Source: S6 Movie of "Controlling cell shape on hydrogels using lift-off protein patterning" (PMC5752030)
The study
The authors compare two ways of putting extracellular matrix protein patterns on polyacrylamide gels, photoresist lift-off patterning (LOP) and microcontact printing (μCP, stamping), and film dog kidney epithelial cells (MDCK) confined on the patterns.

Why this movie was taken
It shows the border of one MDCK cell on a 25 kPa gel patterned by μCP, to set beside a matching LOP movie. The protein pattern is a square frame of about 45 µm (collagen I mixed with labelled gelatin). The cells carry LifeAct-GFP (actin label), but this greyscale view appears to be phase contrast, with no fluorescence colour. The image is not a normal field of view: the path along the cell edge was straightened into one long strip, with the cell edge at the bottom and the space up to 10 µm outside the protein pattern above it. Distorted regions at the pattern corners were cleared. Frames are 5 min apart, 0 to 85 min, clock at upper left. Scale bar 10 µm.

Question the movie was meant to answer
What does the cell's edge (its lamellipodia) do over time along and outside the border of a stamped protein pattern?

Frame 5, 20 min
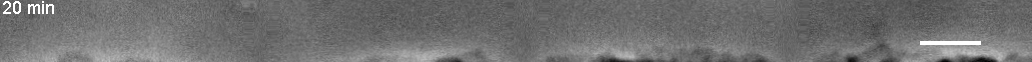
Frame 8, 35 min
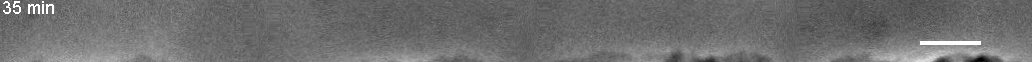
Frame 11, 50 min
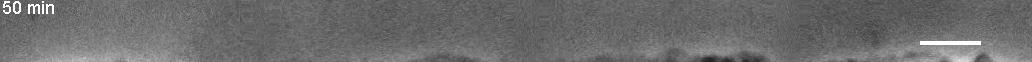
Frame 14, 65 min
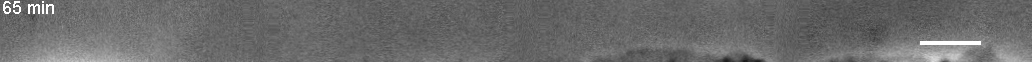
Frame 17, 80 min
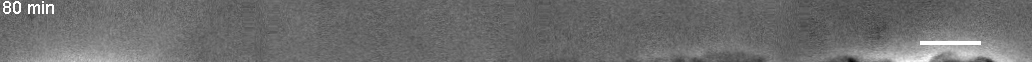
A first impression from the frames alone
Loss of protrusion spreads along the third side from the corner with the silent second side, in steps. Frames: early on, low ruffles occupy almost the whole third side. From about 40 to 65 min the fringe begins roughly 8 µm farther from the second-side corner and that limit barely moves. By 80-85 min it begins roughly another 7-10 µm farther along. The end near the fourth side stays occupied throughout. The second side goes silent around 60 min, between these steps. Inference: silencing may travel around the corner as a peeling or contraction front that pauses at a pinning point, instead of each side switching off as a unit. The notes treat the third side as persistently active and do not describe this shrinking limit. The limit was read by eye and faint ruffles could blur it.

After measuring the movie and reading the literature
Cell peels off its pattern from one corner
One kidney cell on a stamped square of protein slowly pulled away from one corner, so its ruffling edge vanished along the top and then part of the right side; why the ruffles seemed to vanish in steps is not known.

First, what failed. The fringe limit is no nearer to gelatin projections than chance allows (p 0.10-0.11), and the fourth side shows no link between projections and fringe persistence. Pinning is therefore not established. No adhesion marker is available, and the last fringe step cannot be checked in LifeAct because S3 stops at 70 min.

The strip in S6 is the unrolled outline of one cell, the third in S3; the correct time matched best in 14 of 15 frames. The third side is its right side and the silent second side its top.

In this one cell the observation holds. The first active position lies about 3-6 µm from the top-right corner at 0-25 min, 12-15 µm at 40-75 min and about 25 µm at 80-85 min, while the far end stays active. It is not strictly one-way: at one threshold it jumps ahead at 30-35 min and returns, and faint signal reappears near the corner late. Two steps fit the limit better than a line at both thresholds, but one step does not at the looser one, and the points are not independent.

The cell margin itself withdraws. LifeAct just inside the border fades broadly in order from the top-left along the top, then down the right side. Near the top-right corner it falls to background even 2-5 µm inside the pattern; the far end keeps about half of its starting signal. This supports the reader's idea of withdrawal travelling round a corner and argues against sides switching off as units. Contractility as the driver is untested.

The pause is not seen in LifeAct at the two lower thresholds, where the front moves at about 0.14-0.17 µm/min. At the highest threshold it is uneven, with a jump at 40-50 min and a backward step. I cannot say why the fringe steps; threshold crossing by fluctuating ruffles on a smooth withdrawal is simplest.

Among the other five single cells in S1 and S3, three lose at least half of their LifeAct at one or more corners and two do not. One of the three shrinks generally. Spread along a side was not measured in them. The cell in the S5 strip shows no whole side falling silent for good.

The paper plots this strip to 60 min (Fig 5D) and this cell's top-left corner (Fig 5B), but the passages read mention only less exploratory edges on stamped gels. The stamped example is a withdrawing cell, a caution for that single-cell comparison. The nearest work opened, on keratocyte edges, already links adhesion with retraction and lateral propagation. What is left is one described case.

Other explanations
A. A front that truly pauses at a pinning point, about 15%. For: the fringe limit holds near 598-602 px for several frames; persistence on the third side correlates with gelatin projections (r 0.38-0.45, p 0.012-0.028, three overlapping thresholds, uncorrected). Against: limit-to-projection distance p 0.10-0.11; fourth side p 0.21-0.44; LifeAct moves on during the plateau.
B. Fringe outside the border survives on protein projections while the margin recedes smoothly, about 25%. Same evidence for and against; not established.
C. Each side switches off as a unit: rejected in this cell; the right side loses LifeAct at its top end and not at its far end.
D. Drift, focus or contrast: unlikely as the main cause, about 5%. Gel shift under 0.5 px; LifeAct agrees. But S3 phase mean falls 103 to 48 as the halo brightens, which may hide faint ruffles.
E. LifeAct fading: rejected; body signal rises 109 to 141. However, bottom and far right also decline (right-side far sixths 0.69 and 0.53 to 0.39 and 0.33), so part of the fall is general and only the near-corner drop to background is specific.

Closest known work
Nearest opened: PMC3086868 (passages): keratocyte edges, where low friction gives retraction and high adhesion gives travelling protrusion waves. Same: adhesion governs edge retraction and lateral propagation. Differs: crawling cells with oscillation, not one-way withdrawal on a frame.
PMC7511357 (opened, passages): protrusions bridge gaps from adhesion anchors. Differs: migration and T-Plastin, no detachment.
PMC3312244 (opened, one passage): actin at focal adhesions, background only.
PMC5752030 (source, passages): same cell, withdrawal not discussed there.
PMC8942371, PMC4766498 (not opened, search openings only): Rho GTPase timing in protrusion and retraction.
Seven searches gave no report of stepwise loss along a stamped border. Left as new: only the description of this one cell.

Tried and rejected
Absolute-darkness threshold gave a noisy limit, replaced by local contrast. Phase edge tracking picked up debris, halo and gel texture, so LifeAct was used. Gelatin extent failed on side 4 because of the scale bar, redone, no correlation there. My first version tied the plateau and last limit to projections at 598 and 672; the chance test does not support this, so that claim is withdrawn. It also left out the uneven LifeAct front at the highest threshold and miscounted the searches (7, not 9). Adhesion markers cannot be tested here.

